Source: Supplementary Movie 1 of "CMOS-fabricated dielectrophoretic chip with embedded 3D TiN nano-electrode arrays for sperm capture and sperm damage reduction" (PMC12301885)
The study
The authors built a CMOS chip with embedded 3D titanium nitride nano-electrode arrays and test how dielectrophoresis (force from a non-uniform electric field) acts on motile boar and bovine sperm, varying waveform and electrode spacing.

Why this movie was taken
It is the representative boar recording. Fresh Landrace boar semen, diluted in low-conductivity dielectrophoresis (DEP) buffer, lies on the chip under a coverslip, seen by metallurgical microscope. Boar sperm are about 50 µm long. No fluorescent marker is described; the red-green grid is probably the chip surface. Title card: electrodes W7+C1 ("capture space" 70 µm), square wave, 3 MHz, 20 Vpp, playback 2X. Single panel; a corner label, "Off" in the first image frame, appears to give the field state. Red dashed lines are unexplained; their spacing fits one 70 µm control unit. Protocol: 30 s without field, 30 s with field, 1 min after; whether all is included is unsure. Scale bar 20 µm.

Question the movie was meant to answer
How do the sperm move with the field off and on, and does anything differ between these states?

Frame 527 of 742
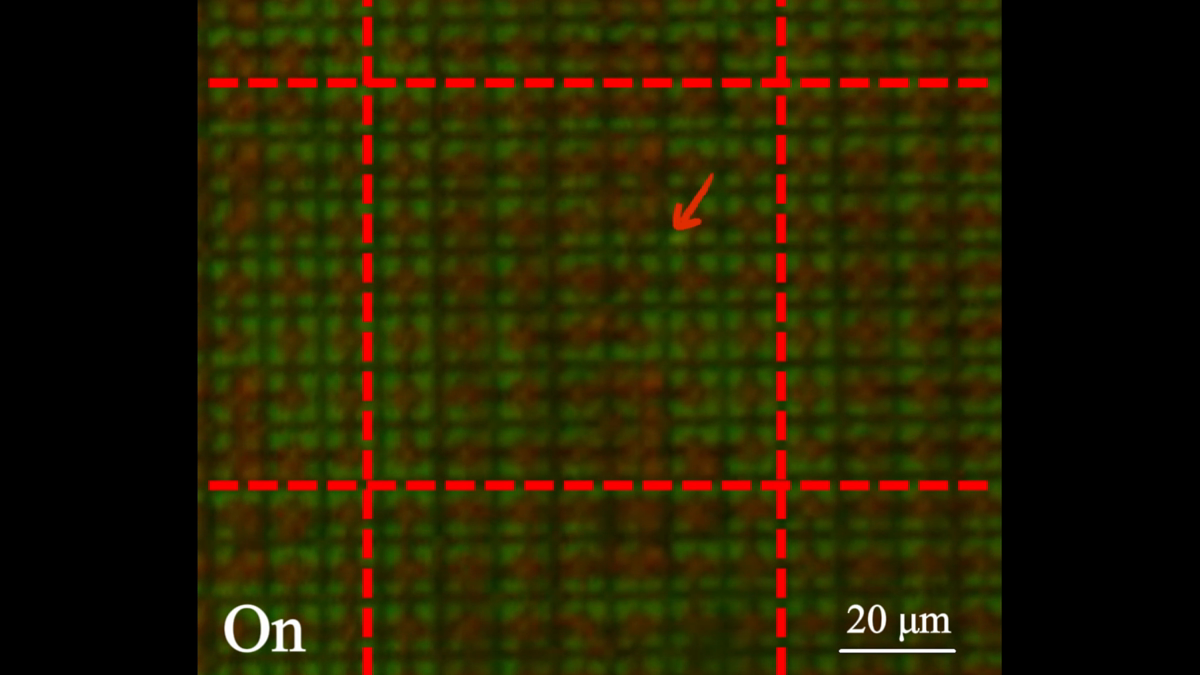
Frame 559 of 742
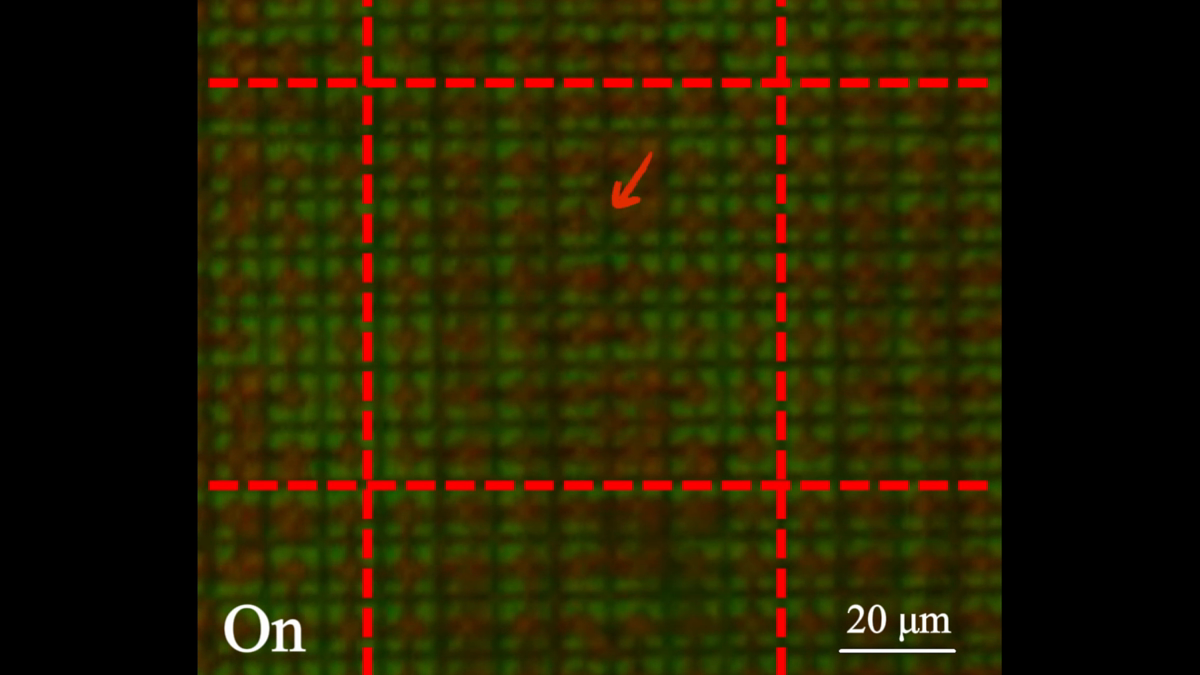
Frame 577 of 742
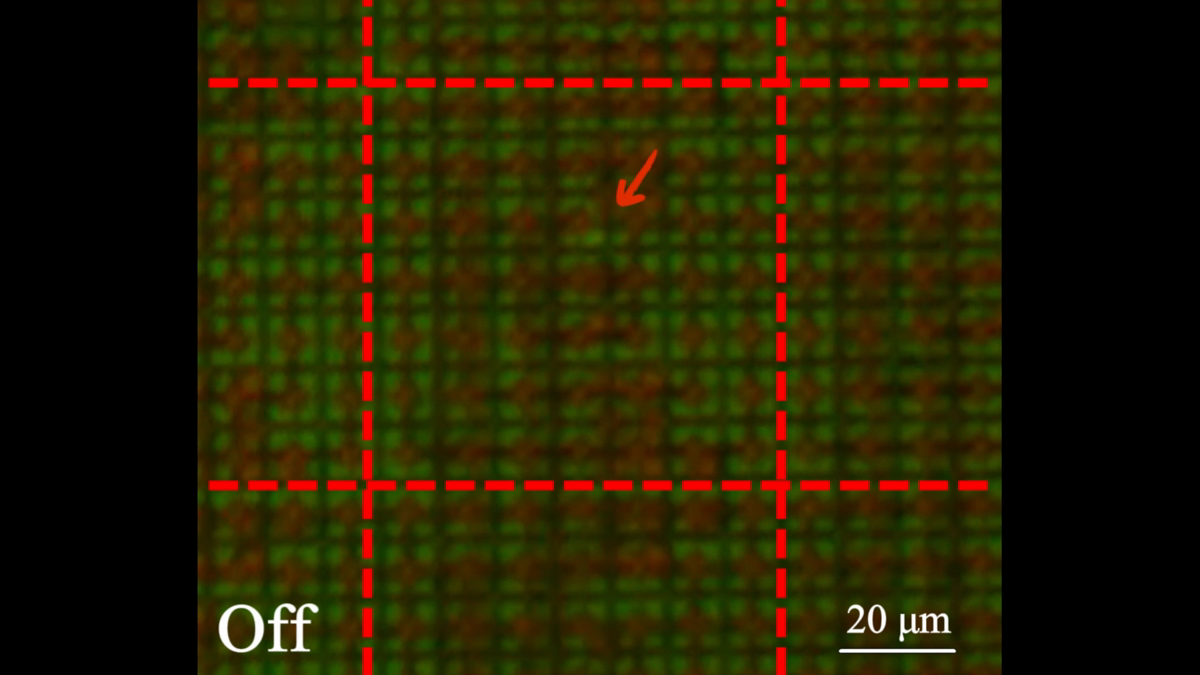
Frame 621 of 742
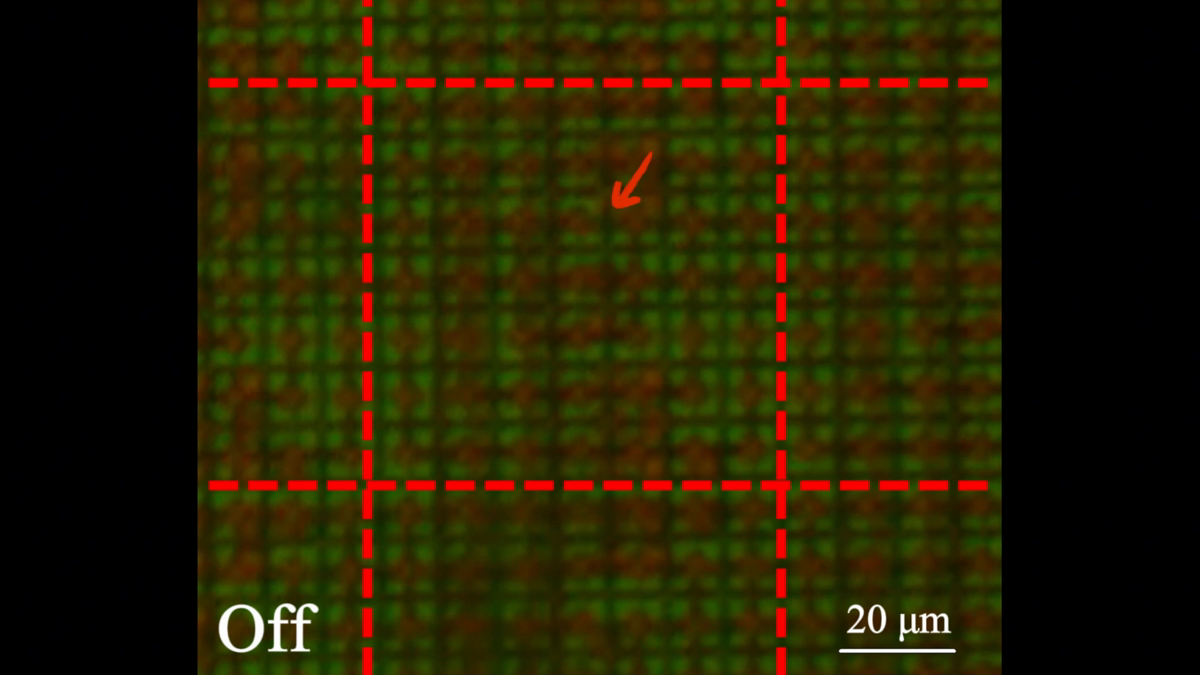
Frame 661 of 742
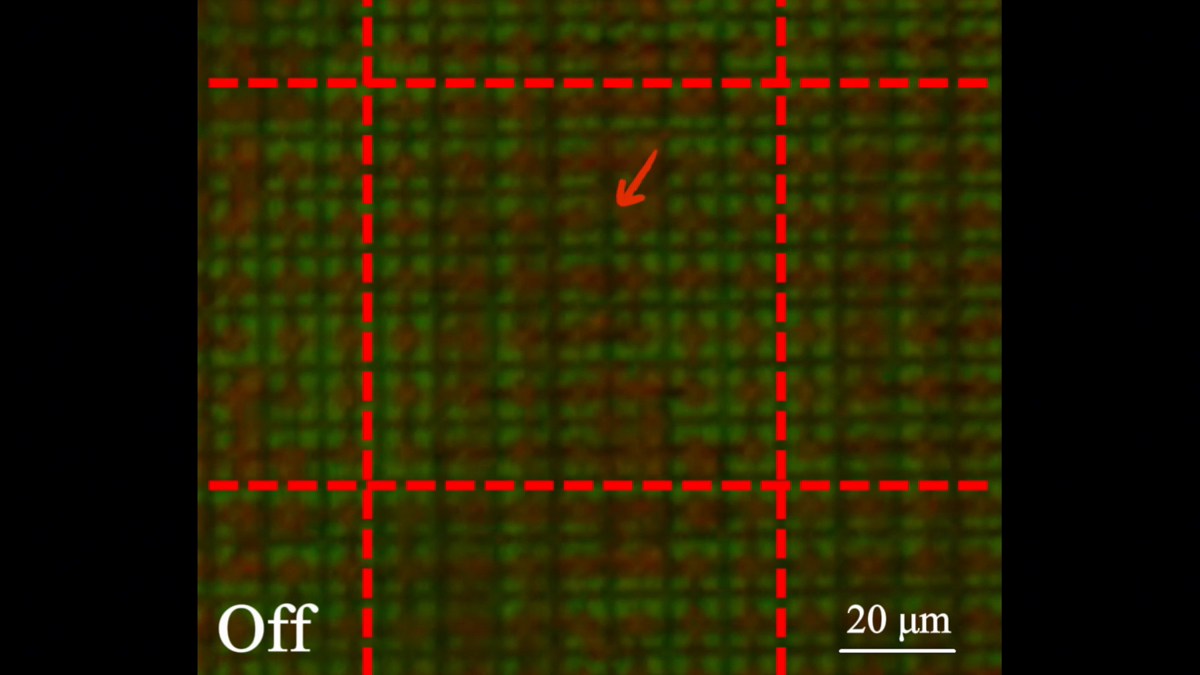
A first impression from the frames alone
A motile-looking sperm is held at one spot, and the hold continues unchanged through field switch-off. Seen in frames: from about frame 553 the head stays within about 2 µm of one place and still alternates between dark and bright. It does the same from switch-off at frame 577 to about 629. Established: dielectrophoretic force disappears almost at once when the field ends, so the field alone cannot hold the cell afterwards. Inference: the cell is loosely attached to the chip while still beating, perhaps after the field pressed it down (capture with memory), or it stuck by chance. This matters because 'captured' and 'stuck' look the same unless release is tested.

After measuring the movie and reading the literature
One sperm stays put after field ends
One boar sperm that had settled onto a spot near the end of an electrical trapping pulse stayed there, still flickering, for about three seconds after the on-screen label says the field was off; what held it was not tested.

What is missing comes first: there is no sham pulse, no repeated switching, no electrical readout and no view of tail or focal height, so the cause of the hold cannot be tested. The result rests on one cell at one switch-off, and the bovine movie does not strictly repeat it.

The first reader's observation is in the pixels. With the chip pattern removed and the arrow masked, the marked boar sperm is a small body alternating between dark and bright. For most of the field period it circles widely: 123 overlapping windows have a median radius of 4.9 um and never below 2.6. From about frame 553, some 1.6 s before the Off label, it tightens onto one spot. Its median position is (588,212) px just before and just after Off. Comparing 10 detections on with 18 off, spread is 2.10 against 2.43 um (p 0.53, ratio 0.82-1.96) and the mean shift 0.5 um (p 0.75). That is no detectable change, not proof of none. A looser track is less tidy, with a 1.4 um shift and only 17% of on-detections within 2 um. The body fades from about 619 and is last detected at 627; it is not seen swimming off.

It is the only site in the field occupied in all three 12-frame windows from 553 to 624. It lies about 12 um from the centre of the dashed square. If that square is the control unit, the cell was not on the central electrodes or at the outer ring (Figure 3).

Dielectrophoretic force cannot outlast the field. If the label is right, something else kept the cell there. Loose tethering of an active sperm fits best: mouse sperm do this without any field, spinning, flickering and detaching after seconds. Tight circling or near-vertical swimming at the wall remains a serious rival. That the field pressed the cell into place is possible but unsupported: the hold began about 28 s into the pulse.

In the bovine movie the body moved about 8 um after Off and only then became still, without flicker. It stayed nearby, but this is a different sequence and counts against 'unchanged' holding as a general effect.

The paper recorded a minute after switch-off, but I found no result for it in the text read, the four figures or the supplement text. It counts 'lingering or rotating' sperm as captured, which this cell would satisfy. The group's earlier chip left a minority of E. coli attached. So this is an ordinary event: a caution that capture should be checked by release. One cell says nothing about how much of the reported efficiency is affected.

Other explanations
1) Tight circling or near-vertical swimming at the wall without adhesion (about 25%). For: 1.5-2 um residual radius, excursions to 5 um, alternating contrast, final fade as if leaving focus. Against: same median position over about 46 frames across Off.
2) Field-induced sticking, 'capture with memory' (about 10%). For: hold began with field on. Against: began about 28 s into the pulse, about 12 um from the square's centre; Movie 2's body moved about 8 um after Off before resting. Needs sham; not testable here.
3) Label late or residual field (about 5%). The label is an overlay with no readout; On lasts 450 frames, matching 30 s at 2X. If the field really ended by about 553, tightening would follow switch-off, as in Movie 2.
4) Fixed feature, arrow artefact or debris (under 3%). Against: absent before 549 and after 629, bipolar contrast, survives arrow masking. A faint dark mark near (625,195) was an arrow artefact.
5) More than one cell (under 5%): earlier identity follows the authors' arrow; frames before about 527 could include neighbours.

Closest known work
Nearest: PMC4354980 (passages read): mouse sperm tether transiently, spin, oscillate in brightness and detach spontaneously after about 4 s, no field. Same behaviour; what is left as new is only that one boar sperm shows it across a DEP switch-off.
PMC11473421 (passages read): same group; after switch-off most E. coli are released, a minority stay attached, attributed to clustering or low vitality. Bacteria; no sperm release result in the passages read.
PMC11983159 (passages read): same group; captured boar sperm rotate in the field region, suggested to be DEP torque. Here flicker continues with field off, so flicker alone does not show torque.
PMC5680276, PMC8159377 (search abstracts only): head-tethered sperm beat or rotate about the tether point.

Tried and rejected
Rolling-median background: biased by the parked arrow, replaced by an arrow-masked one. RMS in a box at the spot: dominated by the arrow. Flicker period: aliased at 133 ms, 12 and 27 points, no frequency claimed. Field-wide site scan as a sham: pre-field windows are dominated by a drifting shadow, so not used as one. Movie 2 as a repeat: withdrawn, because the body moves about 8 um after Off. Literature searches on persistence after DEP, sperm sticking and release after trapping gave nothing closer.

